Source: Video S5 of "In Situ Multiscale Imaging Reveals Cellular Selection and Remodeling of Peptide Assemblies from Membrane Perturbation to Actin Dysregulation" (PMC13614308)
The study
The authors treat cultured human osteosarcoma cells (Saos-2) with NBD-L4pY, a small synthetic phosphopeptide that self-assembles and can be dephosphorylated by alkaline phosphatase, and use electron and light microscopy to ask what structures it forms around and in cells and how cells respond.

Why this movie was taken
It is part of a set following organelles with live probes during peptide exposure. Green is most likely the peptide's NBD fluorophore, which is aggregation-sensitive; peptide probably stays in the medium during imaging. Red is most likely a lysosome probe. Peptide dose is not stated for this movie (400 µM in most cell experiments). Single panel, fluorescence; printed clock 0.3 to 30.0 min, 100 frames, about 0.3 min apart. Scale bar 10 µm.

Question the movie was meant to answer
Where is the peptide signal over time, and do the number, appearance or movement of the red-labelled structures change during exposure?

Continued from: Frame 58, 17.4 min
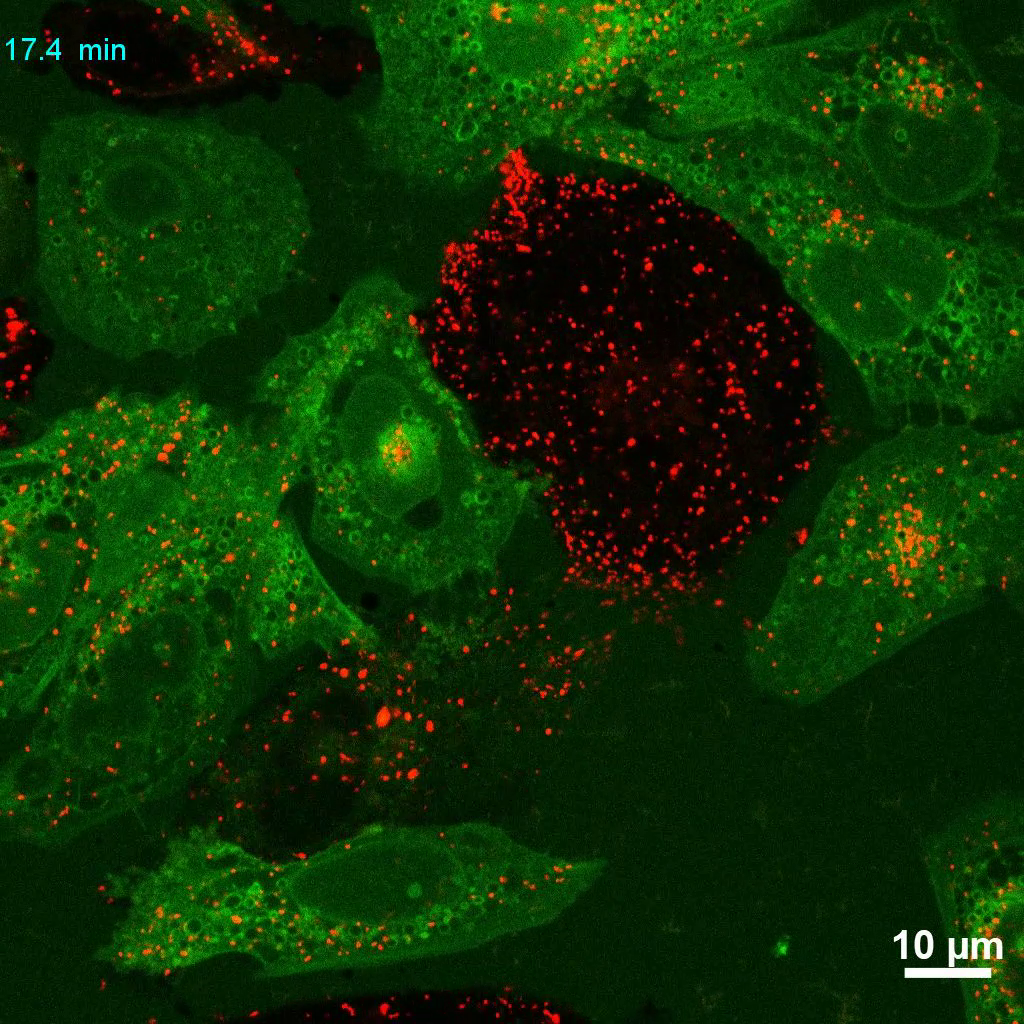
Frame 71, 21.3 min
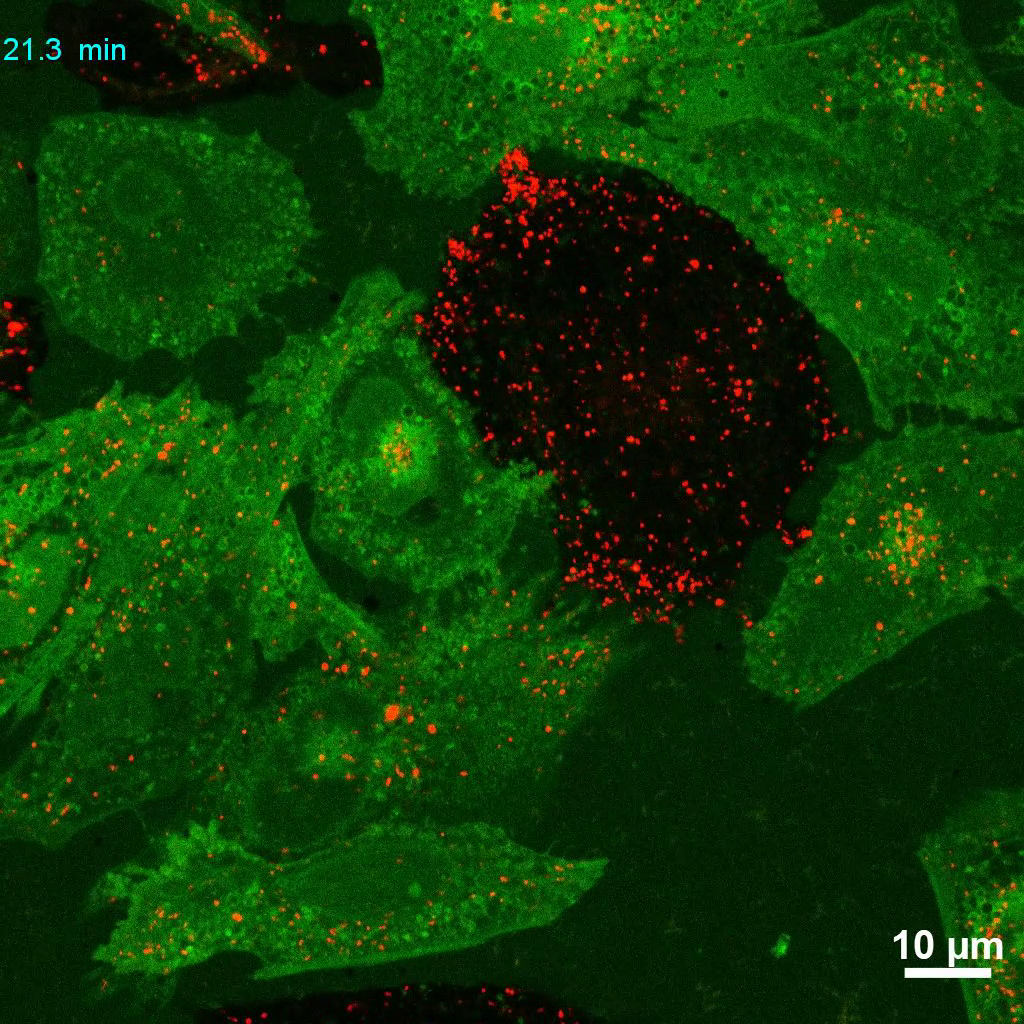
The cell above the spindle cell goes from leaking NBD-L4pY to concentrating it. Its right part and its perinuclear cytoplasm both pass medium level by about 17.7 min, and its nucleus follows by about 18.0; the right part levels off near 19 min at more than twice the medium. Simple diffusion through a leaky membrane should stop near medium level, so the excess probably reflects peptide binding or assembling on internal membranes and proteins, where NBD brightens. A bright haze over the middle of its nucleus, beside the juxtanuclear lysosomes, fits a membrane-rich zone.

Lysosomes in this cell stop moving as it fills. The share of puncta staying in place over 0.9 min rises from one quarter at about 17 min to roughly three quarters by 18.3, and the puncta remain discrete. Those in the large, peptide-excluding cell visibly rearrange. Lysosome transport has therefore probably stalled with filling, perhaps through ATP loss or cytoskeletal damage.

In the left-edge cell, the nucleus, dimmer than its cytoplasm early in filling, now outshines it, so peptide probably binds nuclear components.

The large and upper-left cells remain well below medium level; their faint, parallel rise fits the sinking plane. Dark-lumen vesicles and nuclear outlines fade while edge fingers sharpen, consistent with that lower plane rather than vesicle recovery.

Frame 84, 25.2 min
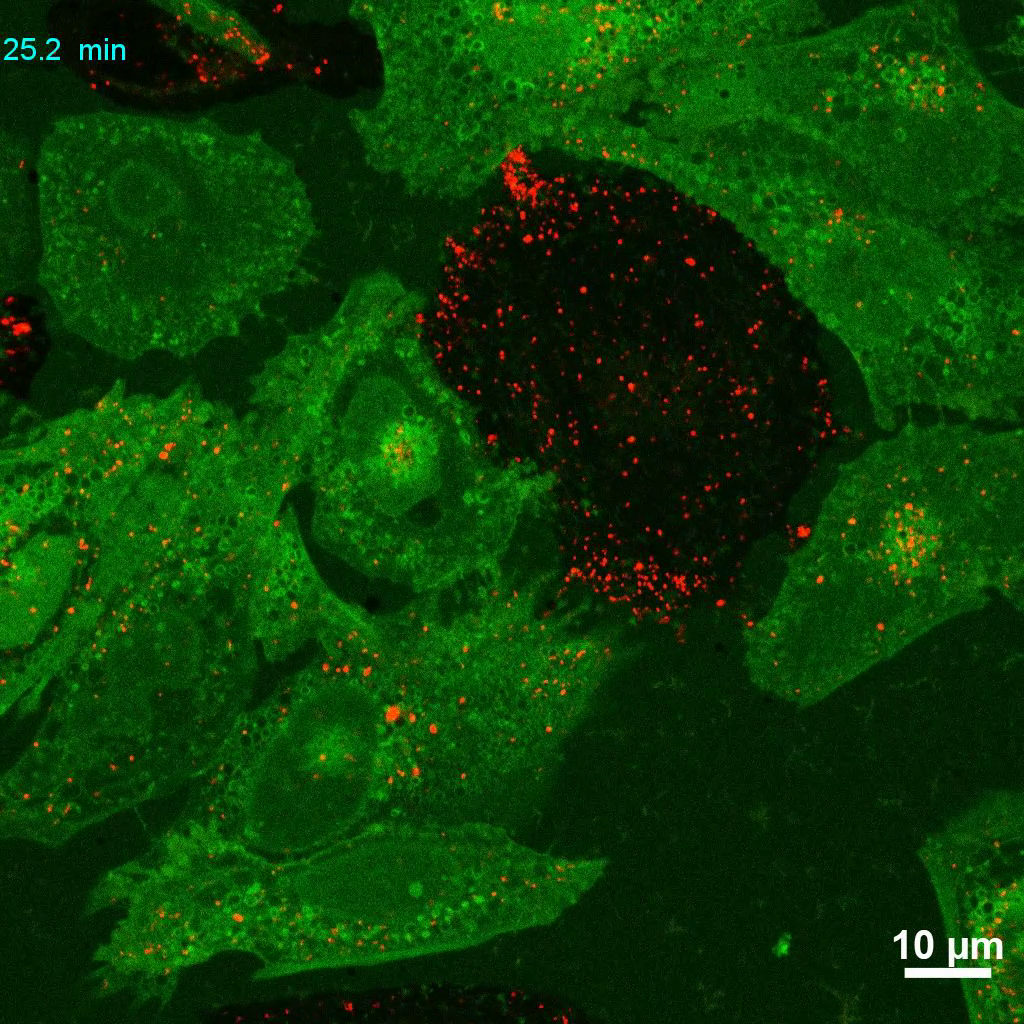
The large cell is probably beginning to leak NBD-L4pY. Its interior climbs from about one third of medium level at 21.3 min to about 0.6 by 25.2. Until 24 min the still-excluding upper-left cell rises in parallel, so the lower plane may explain that part. From about 24.6 min the plane rises and the upper-left cell darkens again, yet the large cell's interior keeps brightening. Peptide specks near its surface sharpen at about 22-24 min and fade as the plane rises; similar specks were visible in the low plane at 7.8 min, so they are probably long-standing deposits on its underside rather than new uptake. Fine streaks in the open medium, fixed in place since about 12.6 min, suggest that peptide also assembles away from cells.

Lysosomes in the large cell keep rearranging, with only about half holding position over 0.9 min, and a small group at its right edge, loose at 21.3 min, gathers again by 23.1. Transport therefore persists this early in the leak. Fewer puncta are visible, mainly near the upper-left and lower margins; a changed focal plane or bleaching could explain this as well as loss. In filled cells, lysosomes remain discrete and nearly fixed, supporting stalled transport.

Nuclear outlines and dark-lumen vesicles sharpen again in several filled cells, consistent with a rising plane. More vesicle swelling is possible but unproven.

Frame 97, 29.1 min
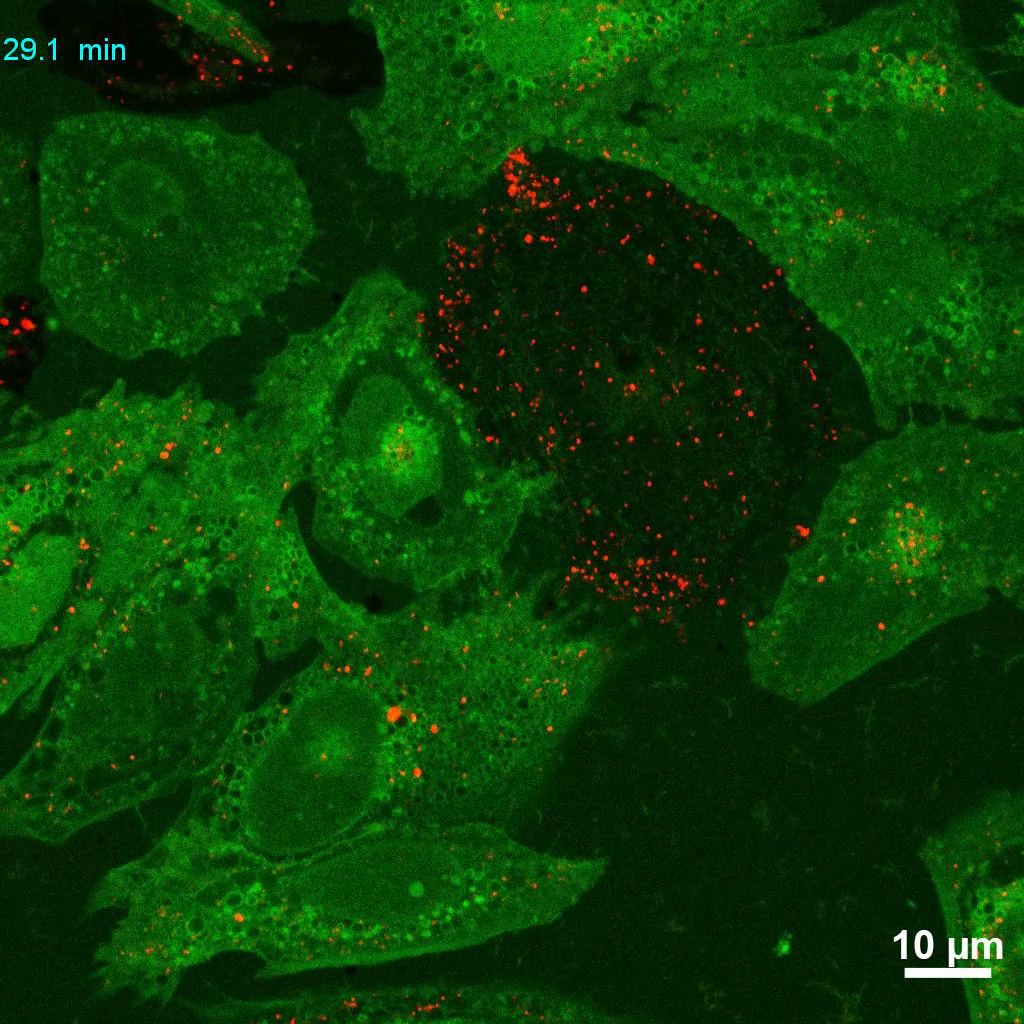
The large cell's barrier to NBD-L4pY now fails clearly. Its interior, already about 0.6 of medium level at 25.2 min, rises steadily, passes medium level near its centre by about 28.2, and is close to it elsewhere by 29.1, with no bright rim first. This gradual rise fits peptide leaking through a permeabilized plasma membrane. A faint central haze may be early internal binding, while a round body about 3 µm across stays dark as its surroundings brighten, probably a vacuole whose membrane still excludes peptide. The cell at the lower edge fails more abruptly: after a slow rise from about 25 min it more than doubles between 26.7 and 27.0 min and then exceeds the medium. The upper-left cell and a small cell at the left edge still exclude peptide.

The large cell's lysosomes become fewer or dimmer but remain discrete. The share holding position over 0.9 min rises from about one half near 26.4 min to about 0.6 by 28, so transport is slowing as the cell leaks, whereas no such steady trend appears in the few puncta of the excluding upper-left cell. Bleaching or focus could explain the dimming.

In several cells filled earlier, dark-lumen vesicles enlarge or multiply, notably beside the nucleus above the spindle cell, while nuclear outlines stay sharp. That strengthens the case for organelle swelling.

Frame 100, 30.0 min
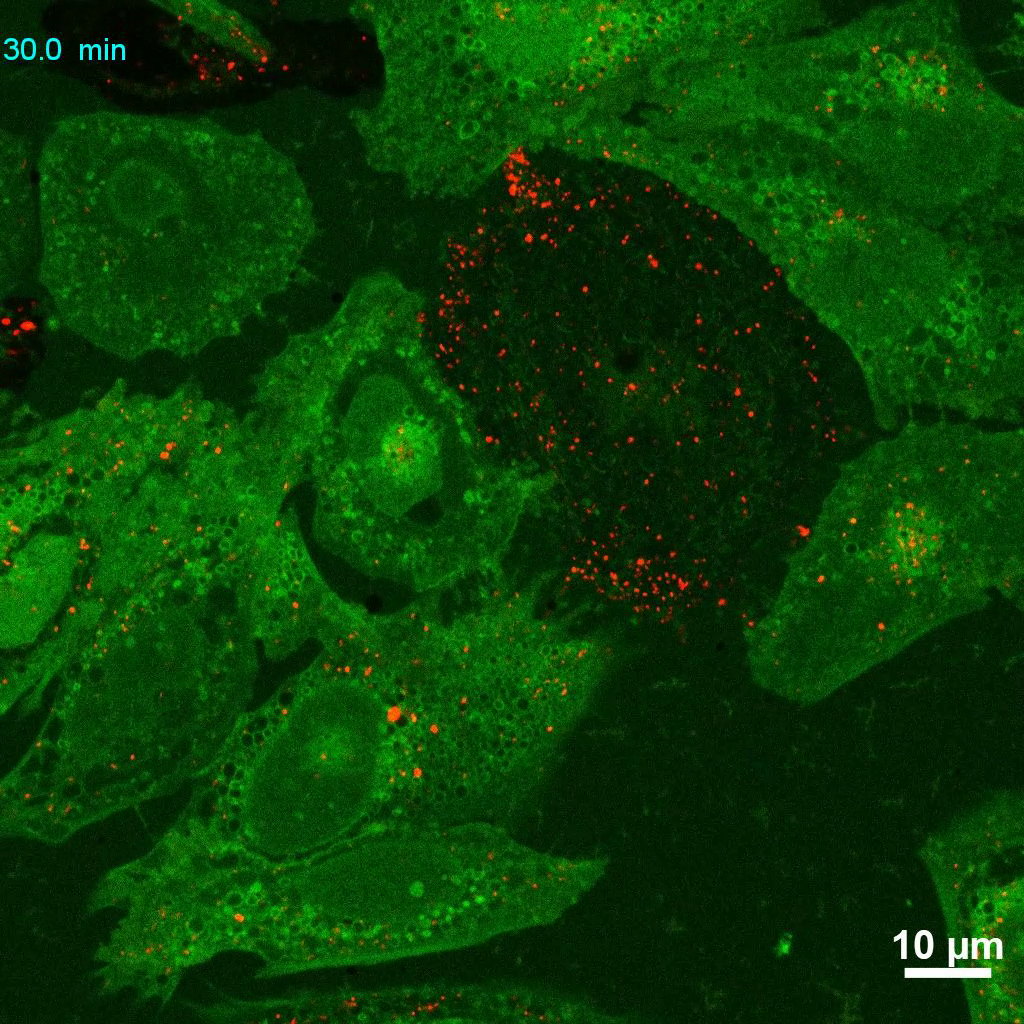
The large cell keeps filling with NBD-L4pY, but slowly. Its interior brightens slightly and now roughly matches the medium, and the haze near its centre becomes a little clearer. That fits peptide equilibrating across a leaky plasma membrane and starting to bind internal membranes, the step that carried the cell above the spindle cell past medium level. The round dark body beside the haze still excludes peptide, so its membrane remains a barrier.

Nearly all of this cell's lysosomes now hold their positions, including the dense marginal clusters, whereas they were rearranging before it leaked. This strengthens the link between permeabilization and stalled transport, possibly through ATP loss or cytoskeletal damage, although 0.9 min is short. The puncta stay discrete, with no clear further loss in number.

Cells filled earlier look unchanged, including their dark-lumen vesicles, so swelling does not visibly advance. The upper-left and small left-edge cells still exclude peptide at 30 min, so susceptibility differs greatly between neighbours, perhaps with surface phosphatase activity, which this movie does not measure.

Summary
NBD-L4pY starts outside the Saos-2 cells, and enters most of them when individual plasma membranes stop excluding it. At 0.3 min the medium fluoresces and the cells are dark. From about 2.7 min peptide specks and streaks gather at cells, fitting surface assembly, probably after phosphatase removes the phosphate. Filling then proceeds cell by cell: the spindle-shaped cell by 6.6 min, the middle cell by about 7.5, the upper-right cell near 11, the left-edge cell by 13.5, the cell above the spindle cell between 15 and 18, the lower-edge cell at 27.0, and the large cell gradually from about 25, reaching medium level near 28-29. A small left-edge cell and much of the upper-left one still exclude peptide at 30 min. A companion movie with a membrane dye shows similar cell-by-cell filling.

Sections through cell middles from 12 min show peptide in cytoplasm and on internal membranes. Many cells exceed medium level, so peptide probably binds or assembles inside, where NBD brightens. Speed and lack of lysosomal concentration favour a leaky membrane over endocytosis. Dark-lumen vesicles become prominent, and lysosomes in filled cells nearly stop moving.

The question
The movie answers this partly. Peptide location is clear: medium at 0.3 min, cell-associated patches by 3.9, cytoplasm and internal membranes of filled cells at 13.5, and most cells by 30.0. Lysosomes, if the probe marks them, are not its main destination: the extra peptide-channel signal at puncta is no greater at 13.5 min in most filled cells than in excluding ones.

Lysosome number is unresolved. Visible puncta in the large cell fall to about 30% between 0.3 and 30.0 min, but a similar fall in the never-filled upper-left cell, and the reappearance of many at 11.4, point to focus and bleaching as major contributors. Puncta remain discrete, without obvious bursting. Movement is better supported: transport slows with filling in one cell after another. The share of puncta staying in place over 0.9 min rises from about one fifth to three quarters in the spindle-shaped cell by 7.5 min, from one quarter to three quarters in the cell above it at 17-18.3, and from one half to 0.8 in the large cell at 26.4-29.1. Cells not yet filled kept moving beside filled ones. No untreated control is shown.

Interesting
1. Neighbouring cells lose their barrier about 20 min apart or more, some over minutes and others within 0.3 min. Surface phosphatase, membrane repair or cell state may set a threshold. The asynchrony is certain; its cause is unknown. Phosphatase inhibition, per-cell activity staining and an impermeant dye added with peptide would test this.

2. Filled cells develop conspicuous peptide-rimmed vesicles with dark lumens (13.5 and 30.0 min). Swollen endoplasmic reticulum, mitochondria or endosomes could produce them. I am fairly confident that they enlarge, because in the upper-right cells they widen from 12 to 17 min beside sharp nuclear outlines, though peptide outlining also reveals them. Organelle markers imaged before exposure, with z-stacks, would identify them; osmotic or calcium manipulation would test the mechanism.

3. Nuclei that are dimmer than cytoplasm at 13.5 min approach its brightness later, and the left-edge cell's nucleus goes from about half its cytoplasm's level at 13.8 min to above it by 18.3. Peptide may bind nuclear components after passing pores or a damaged envelope. I am moderately confident, because focus varies. Confocal stacks, an inert dextran and an NBD control lacking the assembling sequence would separate leakage from binding.

